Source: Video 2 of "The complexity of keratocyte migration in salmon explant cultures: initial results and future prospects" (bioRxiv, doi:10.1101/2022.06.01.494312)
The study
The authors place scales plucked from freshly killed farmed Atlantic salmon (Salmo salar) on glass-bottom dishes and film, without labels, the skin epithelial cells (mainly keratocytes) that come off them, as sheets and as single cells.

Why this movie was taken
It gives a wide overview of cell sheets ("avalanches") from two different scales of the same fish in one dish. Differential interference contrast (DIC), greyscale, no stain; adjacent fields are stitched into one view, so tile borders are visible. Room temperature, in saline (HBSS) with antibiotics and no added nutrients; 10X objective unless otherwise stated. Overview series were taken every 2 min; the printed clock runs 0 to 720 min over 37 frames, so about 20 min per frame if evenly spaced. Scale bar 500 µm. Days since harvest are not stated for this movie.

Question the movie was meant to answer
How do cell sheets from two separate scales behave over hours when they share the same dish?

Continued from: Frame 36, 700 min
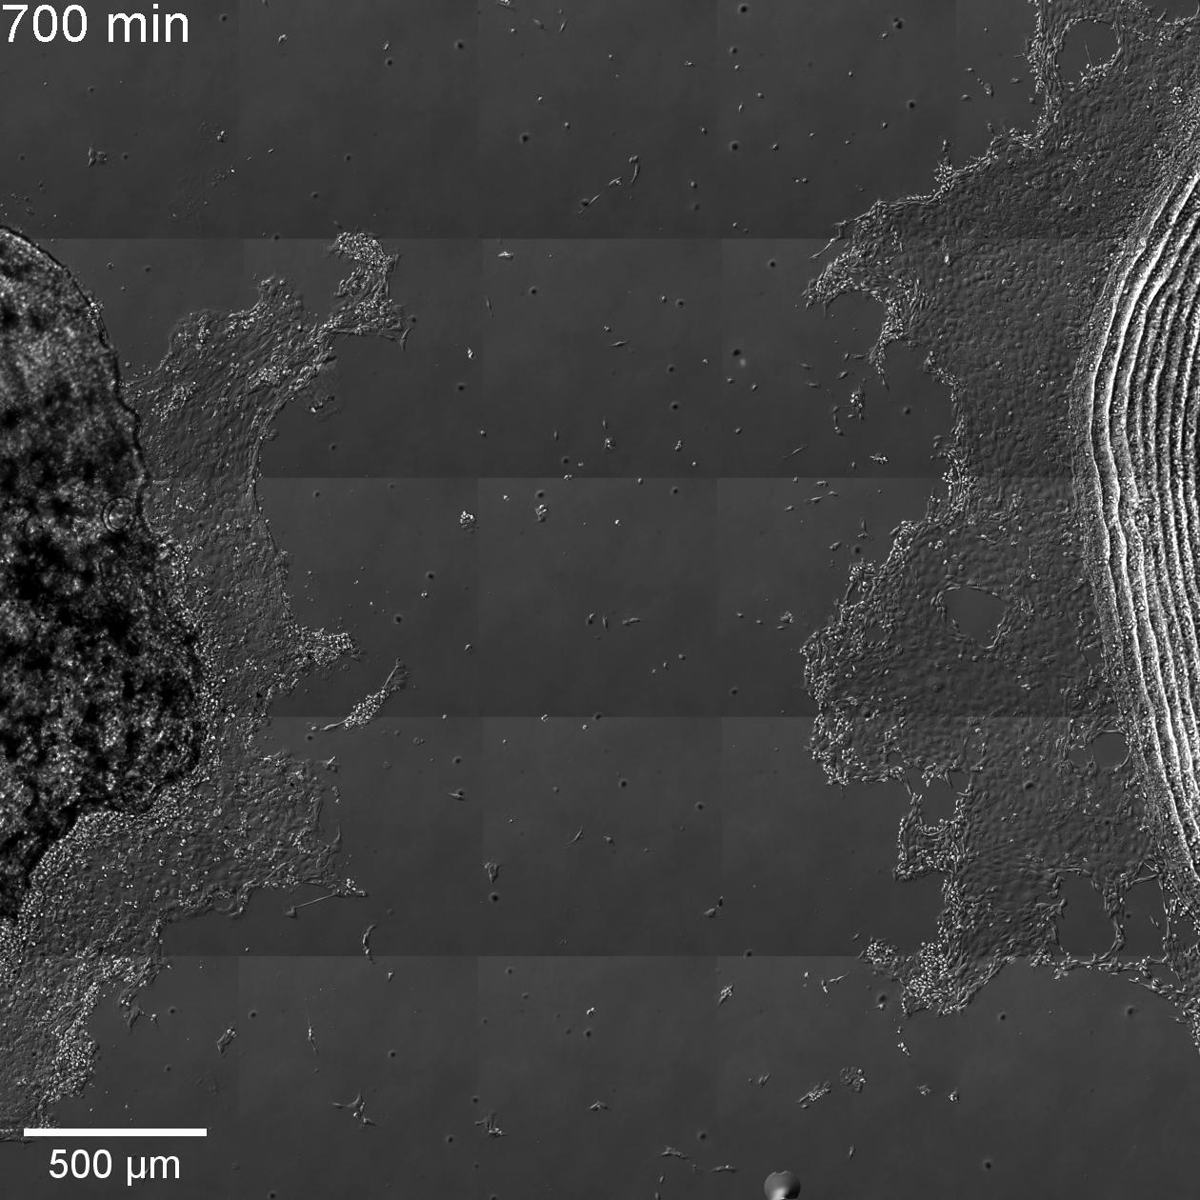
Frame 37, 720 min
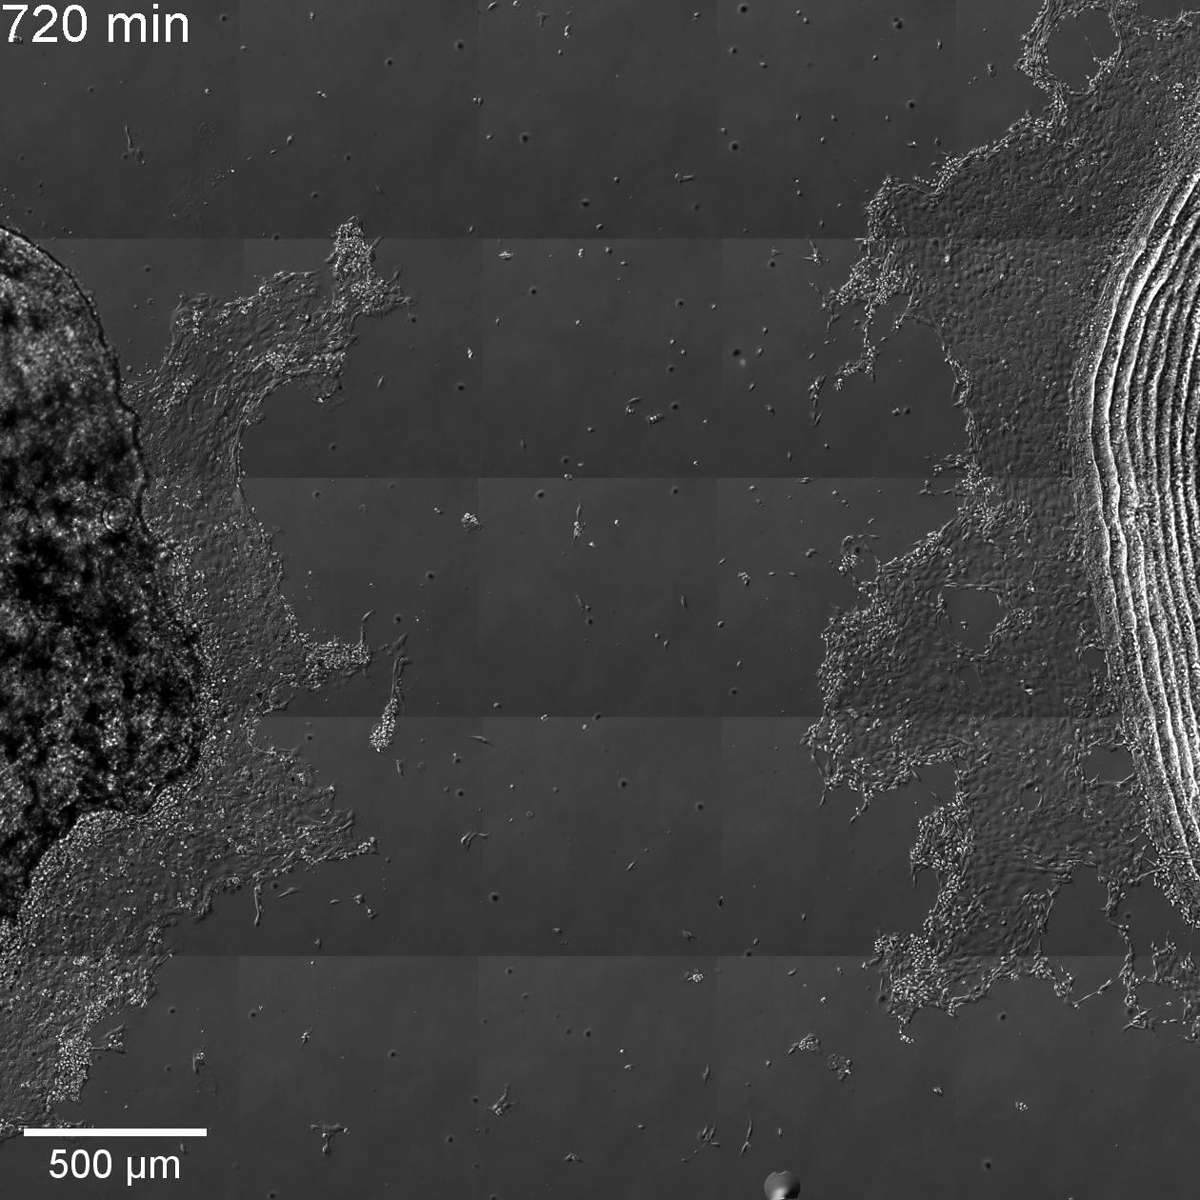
After 12 h, the two sheets are still tearing and mending independently. Their fronts lie about 1.1 mm apart, slightly farther than at the start, and the main sheets never met, so this movie cannot show whether they would merge or inhibit each other on contact.

On the circuli-bearing scale, failure spreads to the edges. The hooked limb unravels into a dangling chain as the pavement behind it draws back roughly 100 µm. The strand closing the gap below the front parts, and the band enclosing the lower gaps breaks into a discontinuous chain. The upper gap widens to about 210 µm and rim openings grow, but the mid-pavement gap changes shape with almost no gain in area. Thin cell bridges probably carry concentrated tension and so give way first. Rounded, high-contrast cells now crowd the margin and also line part of the mid-pavement gap's rim.

On the pigmented scale, the bay deepens by only about 50 µm while cells fill the notch above, reinforcing the cluster's arm. The freed cluster stretches and swings around, and the lower sheet's tip stays cohesive.

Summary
Keratocytes leave each scale as cohesive sheets in which crawling at free edges pulls against cell-cell junctions and adhesion to the glass. At 0 min the circuli-bearing scale already has a broad pavement, while the pigmented scale has only a wedge, a strand, a lower sheet and small patches. The broad pavement first expands, mostly at its lower flank, and peaks near 120 min; its upper and middle margins then withdraw while its lower part spreads, so by 300 min it is reshaped around a protruding wedge rather than smaller. By then the pigmented scale's wedge has advanced and fused with a neighbouring patch along its rim. From 400 to 480 min the circuli-bearing wedge retreats about 400 µm, while the opposite wedge is cut into branching cords. From 480 to 600 min concave margins fill, and a cluster that broke free within the first 100 min rejoins the pigmented scale's sheet, although the other sheet's upper margin tears. From 640 min gaps deep inside the circuli-bearing pavement stay open and enlarge and a bay cuts into the opposite wedge; on the circuli-bearing scale, tearing outpaces repair by 720 min. Traction exceeding cohesion is a likely cause but untested here, since neither force nor actomyosin was measured.

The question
Partly answered. The sheets behave asynchronously. The circuli-bearing one starts large, gains about 0.25 mm² in view by 120 min, and ends about 0.25 mm² below its start, thinned at its edges and perforated. The pigmented scale's starts small and ends with a wider sheet along its rim, about 0.6 mm² larger in view. Neither advances steadily. The gap between the nearest fronts falls from nearly 1 mm (0 min) to about 600 µm (300-400 min), then widens to about 1.1 mm (720 min), mainly because the circuli-bearing front retreats. The main sheets never meet, so merging or contact inhibition remains untested. Nothing shows attraction or avoidance, but soluble signals cannot be excluded without a single-scale control. With one pair of scales, the differences cannot be assigned to scale type. Frames 0, 300, 480, 560 and 720 min show this best.

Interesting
1. Gaps open and heal throughout the movie, but from 640 min one deep in the circuli-bearing pavement grows from about 60 µm to 165 µm in an hour without healing, and others join it. This could mean weakening junctions or adhesions, rising contraction, or local cell loss. The gaps are certain, the cause is not. In suspended mammalian epithelial monolayers, raised myosin contractility alone opens cracks within the bulk rather than at edges (PMC11525174), so rising contraction is plausible, though these sheets sit on glass. Test with E-cadherin and myosin imaging, laser cuts, low-dose blebbistatin and a death dye, with and without nutrients.

2. The free cluster crawls for hours, rejoins its parent sheet by 600 min and is then drawn out again. Cohesion may therefore be reversible. I am fairly confident of the rejoining, but not that true junctions reformed. Test with junction markers, calcium removal and mixed labelled explants.

3. Isolated elongated cells become several times commoner on the glass, and small rounded, high-contrast cells build up along the margins from about 480 min; in the outer 150 µm of the circuli-bearing sheet, bright spots rise from roughly 220 per mm² at 400 min to 820 at 720 min, before and during the final tearing. The first could be keratocytes shed from sheets, or another cell type. The second could be contracted, stressed or piled-up cells, or cells riding on the sheet: keratocytes without substrate attachment ride at the edges of other fish-scale sheets (PMC8918985), and another movie of this study shows small cells crawling on top of a sheet. I am confident of the trend and unsure of identity. Test with keratin and leukocyte markers, viability dyes and 2-min tracking back to each cell's origin.

